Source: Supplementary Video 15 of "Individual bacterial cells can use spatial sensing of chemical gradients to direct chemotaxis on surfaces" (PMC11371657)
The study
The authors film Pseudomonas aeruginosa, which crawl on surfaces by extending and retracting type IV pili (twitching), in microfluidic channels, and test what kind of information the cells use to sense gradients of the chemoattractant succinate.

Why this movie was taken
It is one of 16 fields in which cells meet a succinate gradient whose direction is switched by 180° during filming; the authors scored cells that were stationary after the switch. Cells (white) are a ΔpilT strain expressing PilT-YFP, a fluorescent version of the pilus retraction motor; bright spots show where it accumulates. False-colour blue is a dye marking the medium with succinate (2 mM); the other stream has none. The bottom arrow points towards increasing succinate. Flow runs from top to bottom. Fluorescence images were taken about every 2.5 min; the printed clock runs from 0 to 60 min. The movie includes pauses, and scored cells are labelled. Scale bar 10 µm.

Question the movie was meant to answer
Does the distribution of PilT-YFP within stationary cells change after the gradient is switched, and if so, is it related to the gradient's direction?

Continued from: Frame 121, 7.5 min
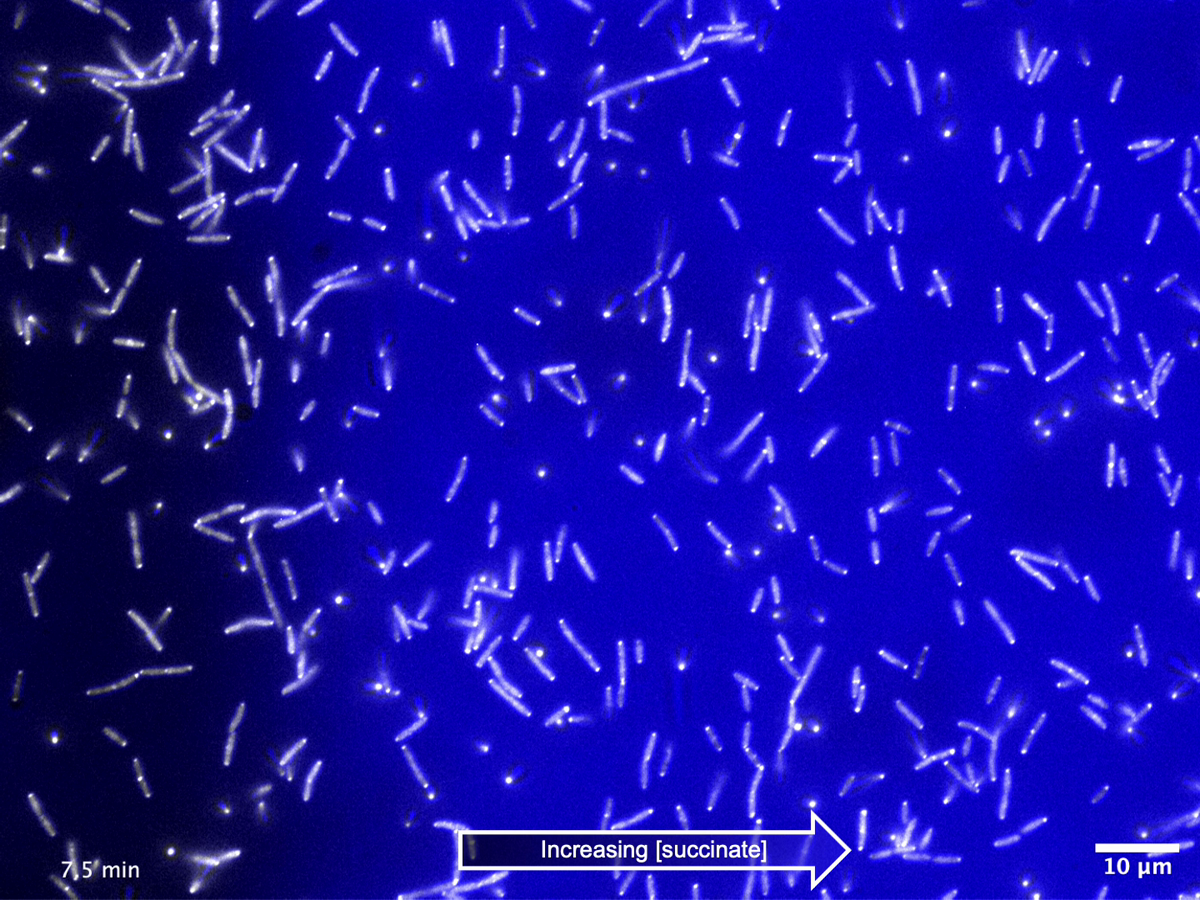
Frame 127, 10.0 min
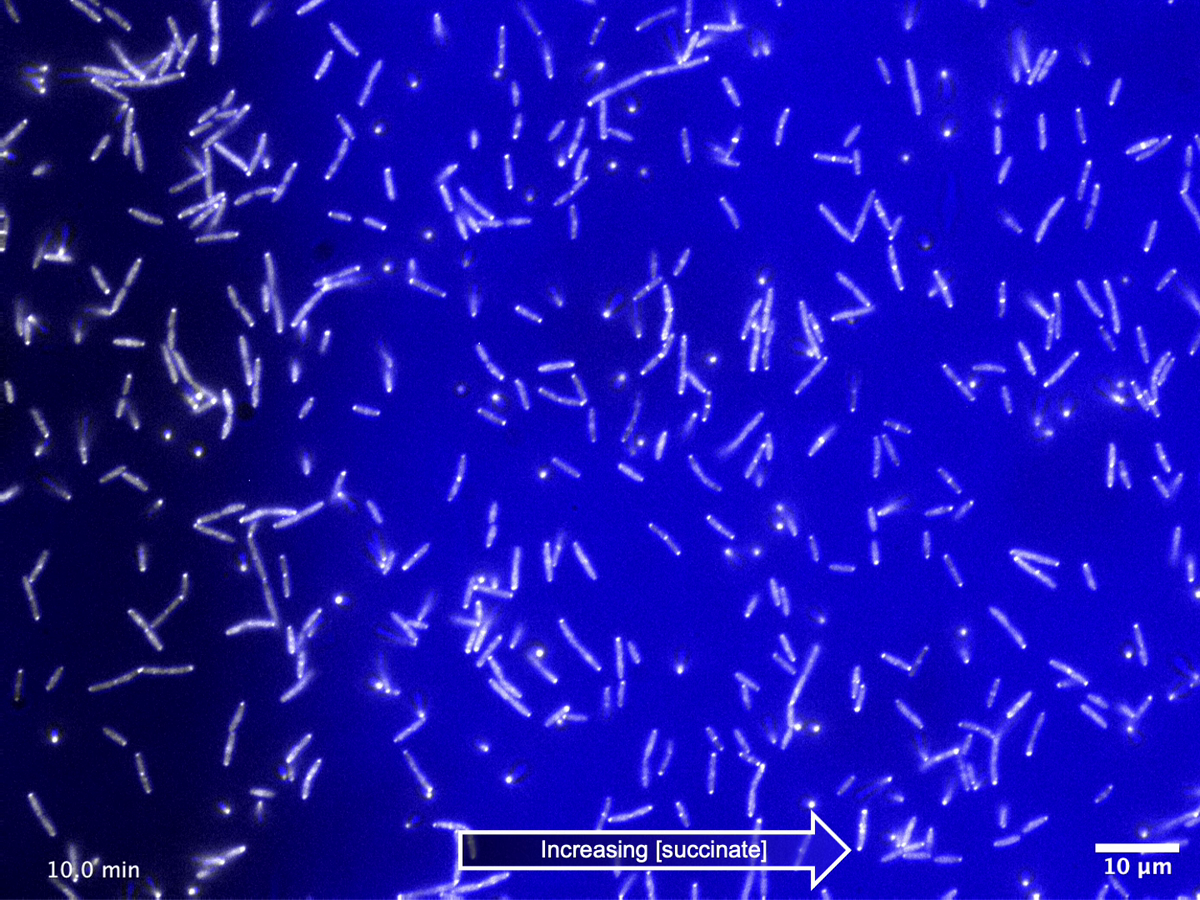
The cells are still under the original gradient, so this fourth step extends the pre-switch baseline to 10 min. The bent chain, the long T-shaped group and many isolated rods hold position with PilT-YFP mainly at their poles, and no common shift along the gradient is apparent by eye.

On the succinate-poor side, a long rod with a mid-body spot is replaced by a half-length, blurrier cell where its lower part lay. Either two daughters separated and one left, which would fit a division-site spot, or the rod tilted up about one pole; the blur favours tilting. Nearby, one arm of a V-shaped pair has become an end-to-end doublet, too much length for growth, so a cell probably joined it. In the succinate-rich region, a rod has swung to meet a neighbour, forming a V.

The mid-field smear has given way to a sharp rod at about the same place, supporting the idea of a cell swinging during exposure.

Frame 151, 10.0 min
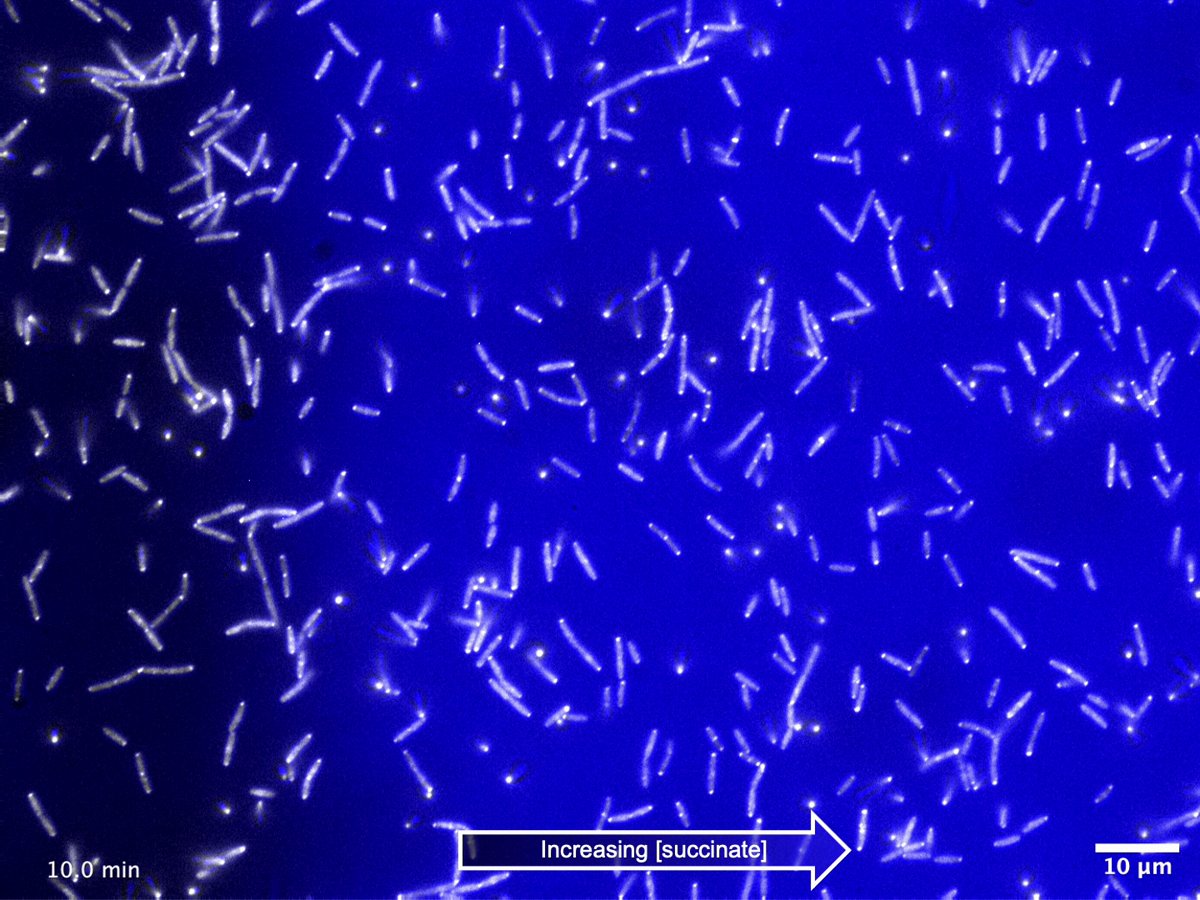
The bacteria show nothing new: the clock still reads 10.0 min, and every rod, PilT-YFP spot and the succinate profile match the previous frame, so the same image is being held on screen. The steady polar spots are not a further sign that retraction motors stay put, and resting cells cannot be counted as stationary for any longer. The half-length, blurred cell on the succinate-poor side also stays ambiguous between a tilted rod and a daughter left after separation, since only a later image could show it lying flat again.

The pre-switch baseline is therefore five images spanning 10 min, all with succinate rising in its original direction. Over that time most resting cells have kept PilT mainly at their poles, but smaller shifts in the balance between poles have not been measured.

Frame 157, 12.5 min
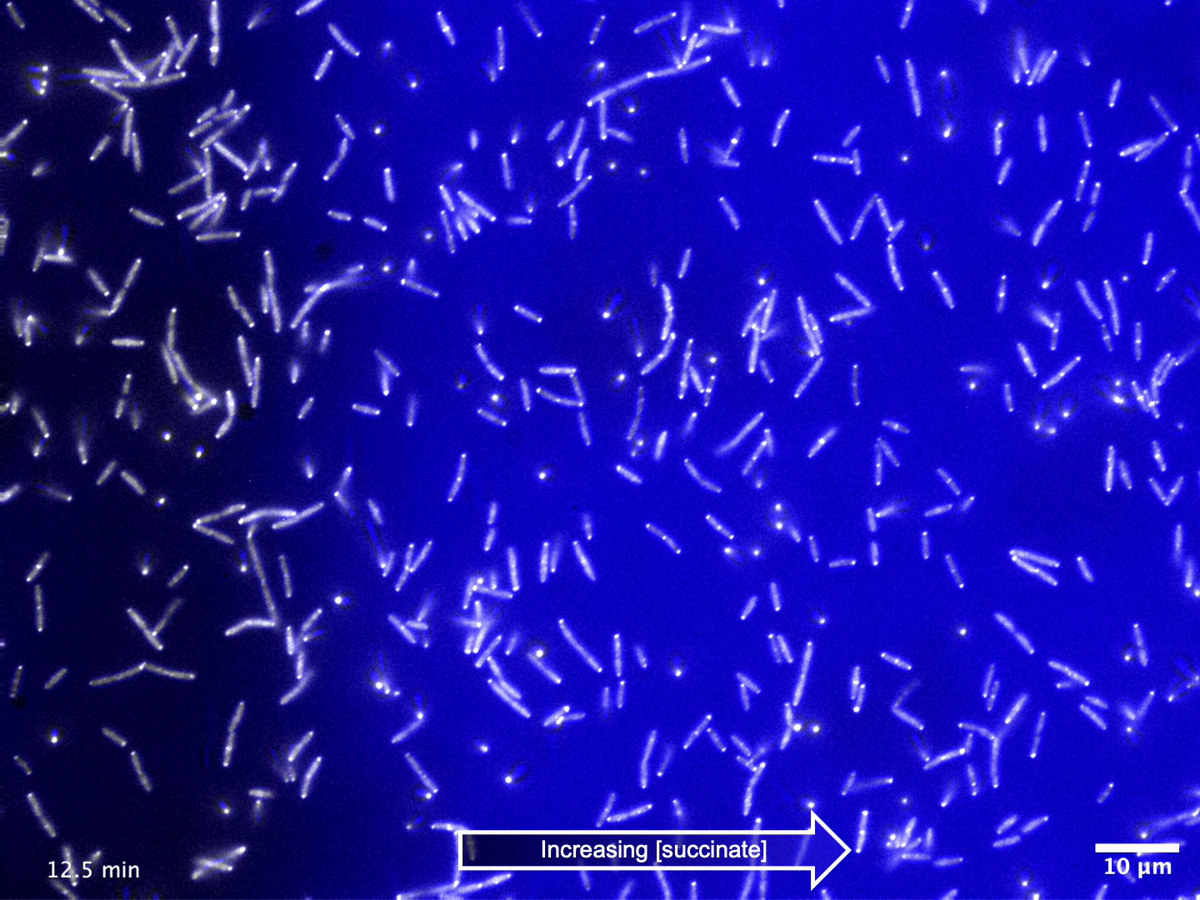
The original gradient still holds, so this fifth step extends the pre-switch baseline to 12.5 min. Most rods, including the T-shaped group and bent chain on the succinate-poor side, rest with PilT-YFP mainly at their poles, and I see no common shift of motors along the gradient.

Contacts between cells are loosening. On the succinate-poor side, the end-to-end doublet now has a gap, supporting the earlier reading that it was two cells; the V in the succinate-rich region has opened at its apex. Pilus retraction could pull such cells apart, as could flow on a weakly held end.

Near the steep part of the gradient, a cluster has rearranged into a fan of rods, and a blurred, tilted cell has been replaced by a sharp V of two rods, so a second cell probably arrived or lay down. The foreshortened rod on the succinate-poor side now appears as a compact spot, which favours further tilting over daughter separation.

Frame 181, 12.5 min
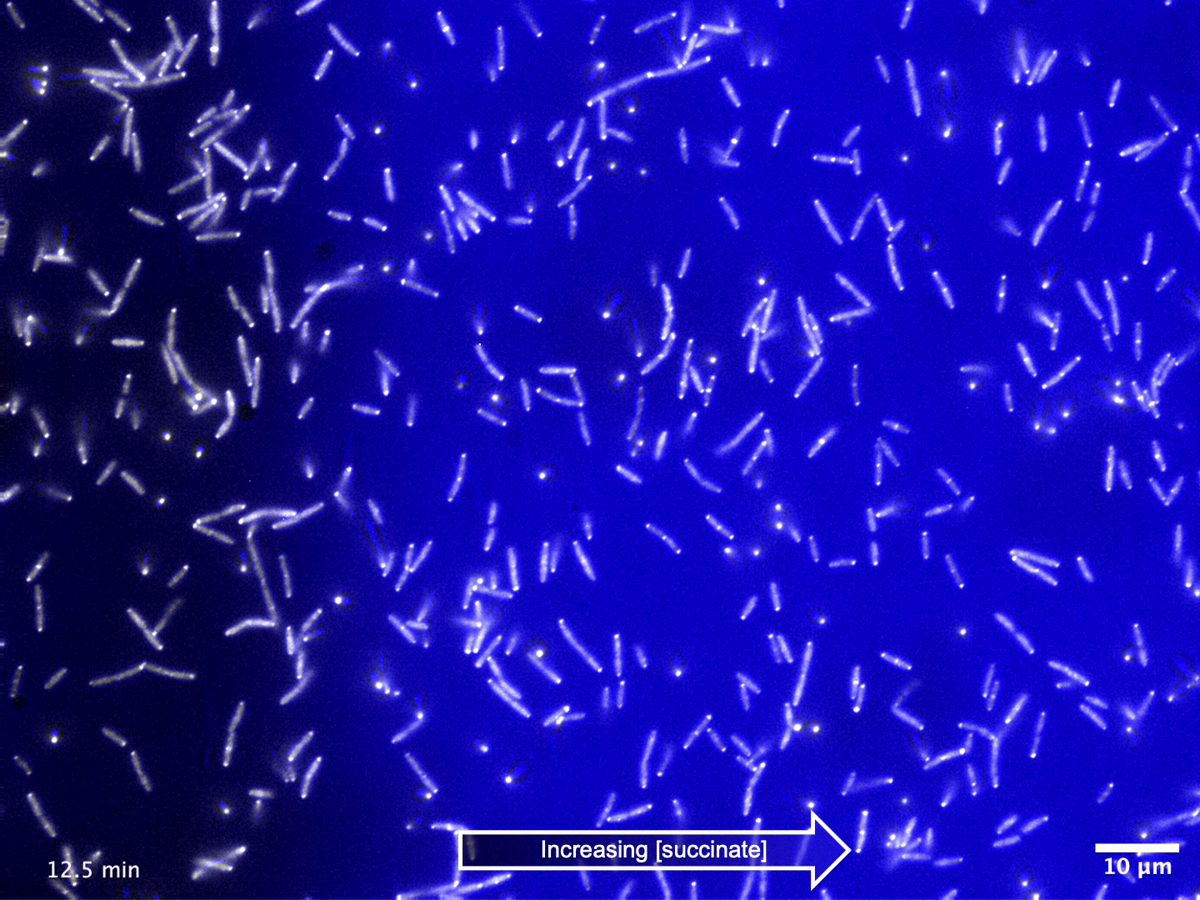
The bacteria show nothing new: the clock still reads 12.5 min, and every rod, PilT-YFP spot and the succinate profile match the previous frame, so the same image is being held on screen. Even the blurred bodies of tilted cells, which would probably shift in flow, are unchanged. The steady polar spots therefore give no further evidence that retraction motors stay put, and the opened V and separated doublet cannot yet be called lasting separations.

The pre-switch baseline is now six images spanning 12.5 min, all with succinate rising in its original direction. Several rods on the succinate-rich side carry a mid-body PilT spot as well as polar ones. If these mark division sites, as I suspect, new poles could acquire motors without any response to succinate, so dividing cells would need to be separated from true pole-to-pole redistribution after the switch.

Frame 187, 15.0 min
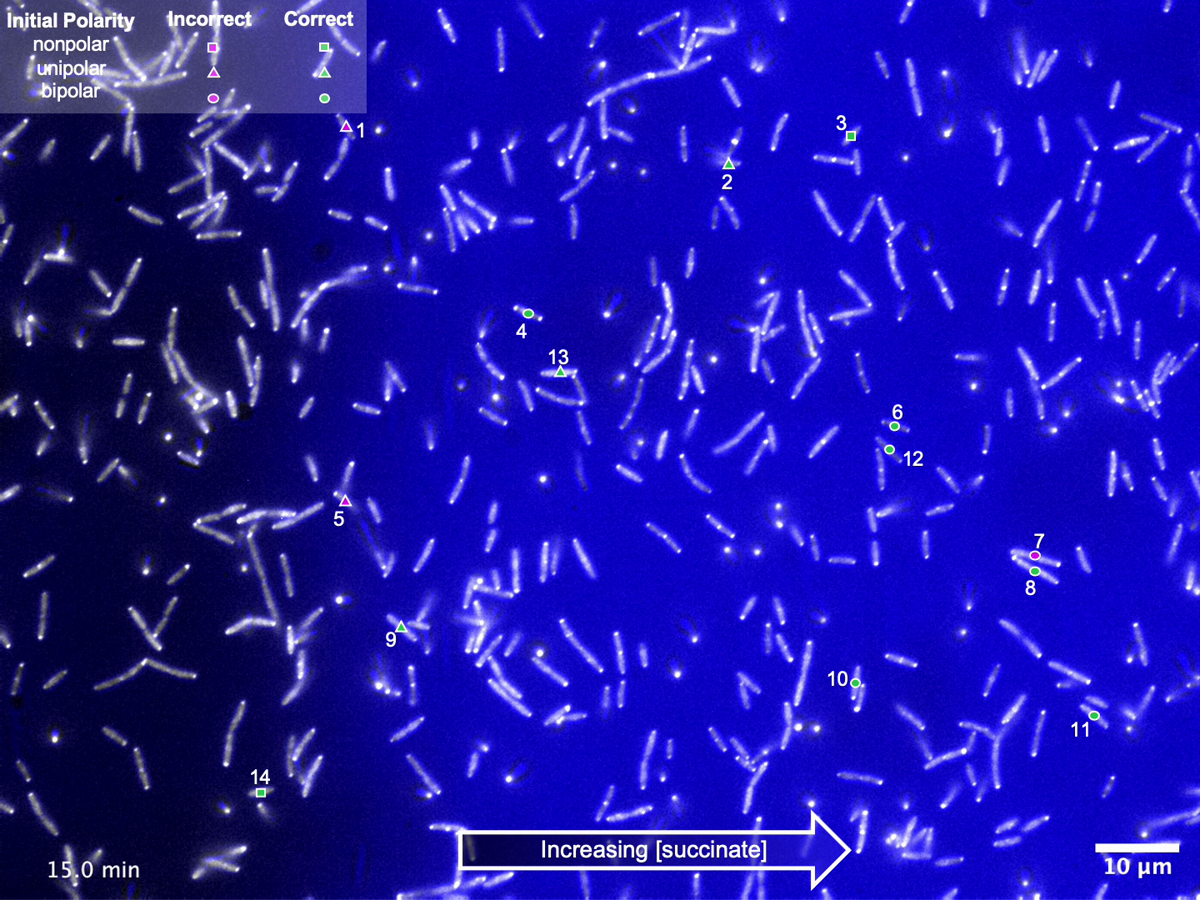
The gradient has not yet reversed, so this sixth step takes the pre-switch baseline to 15 min. Most rods still rest with PilT-YFP mainly at their poles, and I see no shared shift along the gradient.

The authors now label 14 cells by initial PilT polarity: two nonpolar, five unipolar and seven bipolar; eleven are marked correct and three incorrect. The movies' legend calls these repolarisation events, so the labelled cells were chosen because PilT later changed poles in them, and the marks announce outcomes not yet shown.

Poles also vary without any switch. Cell 10, lying across the gradient, already gathers motors at its downstream pole, about 1.5 times as bright as at 12.5 min while the other pole is unchanged.

Rearrangement elsewhere stays local. On the succinate-poor side, a bent cell or end-to-end pair has been reduced to one short rod, its lower half probably separated as a daughter or neighbour and crawled or was carried off. Two other rods now touch, forming a V.

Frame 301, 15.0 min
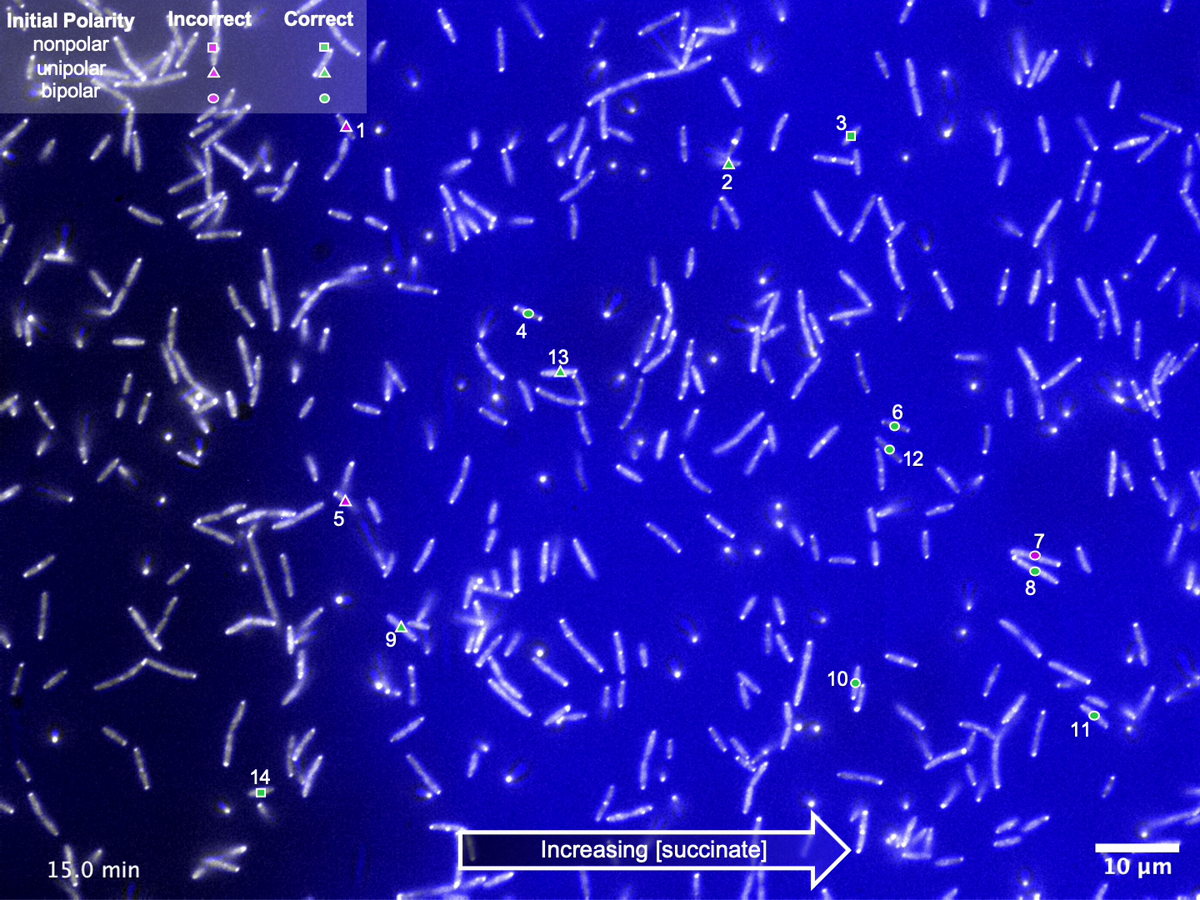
The bacteria show nothing new: the clock still reads 15.0 min, and every rod, PilT-YFP spot and the succinate profile match the previous frame, so the same image is being held while the scored cells are pointed out. The pre-switch baseline stays at seven images spanning 15 min, and no labelled cell has yet shown the response it is scored for.

The labels do sharpen what to watch. Cells 7 and 8 lie side by side, almost parallel, and both start bipolar, yet one is marked incorrect and the other correct. Neighbours this close should meet nearly the same succinate change, so a difference between them would probably reflect noise or internal state, such as existing motor asymmetry or stage of division, rather than a different stimulus. The spatial cue itself is uneven: cells 1, 5, 9 and 14 lie on the slope, where two poles can meet clearly different succinate, whereas most of the others, including 7 and 8, lie where the dye is almost level and any difference along a cell must be small.

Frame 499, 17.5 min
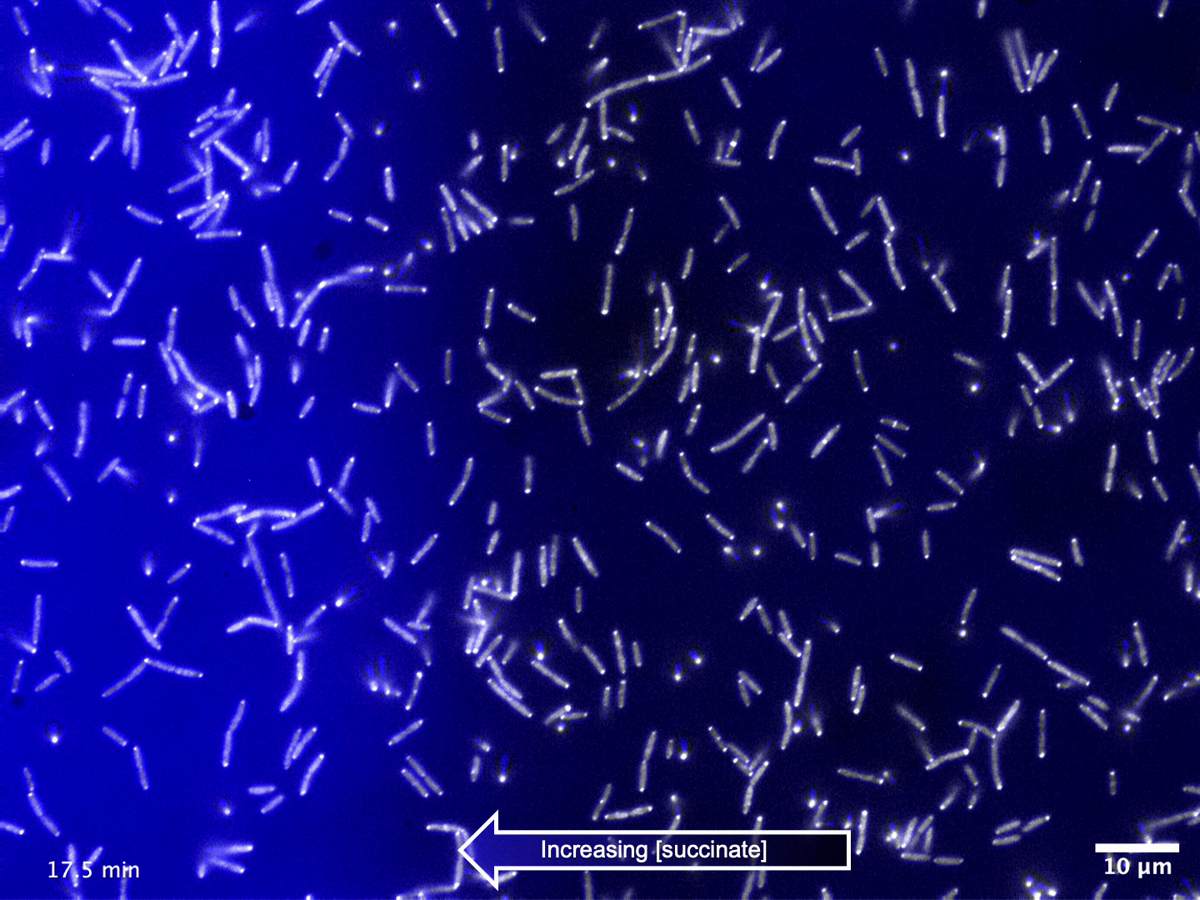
The cells have now met the reversed gradient. Succinate floods the formerly poor side and has largely left the rest of the field, so the reversal also brought the change in local concentration I anticipated. Most scored cells, including 2–4, 6–8 and 10–13, have lost succinate, and cell 14 has gained it. Cells 1, 5 and 9 sit near the crossover, where the slope has reversed but the local level has changed only modestly. That separates two cues: a cell tracking concentration over time would receive different signals in these places, while one comparing its poles would receive the same new direction.

Many resting rods, including the T-shaped group and bent chain, stayed put through the exchange, and I see no population-wide relocation of motors. Single cells differ: cells 1 and 5 now hold most polar PilT-YFP at the pole facing succinate. Cell 10 keeps its bright downstream pole, but that spot was there before the switch, so it is not evidence of a response.

Elsewhere turnover continues: beside cell 14, a tilted, blurred cell gives way to a sharp rod, consistent with it lying down.

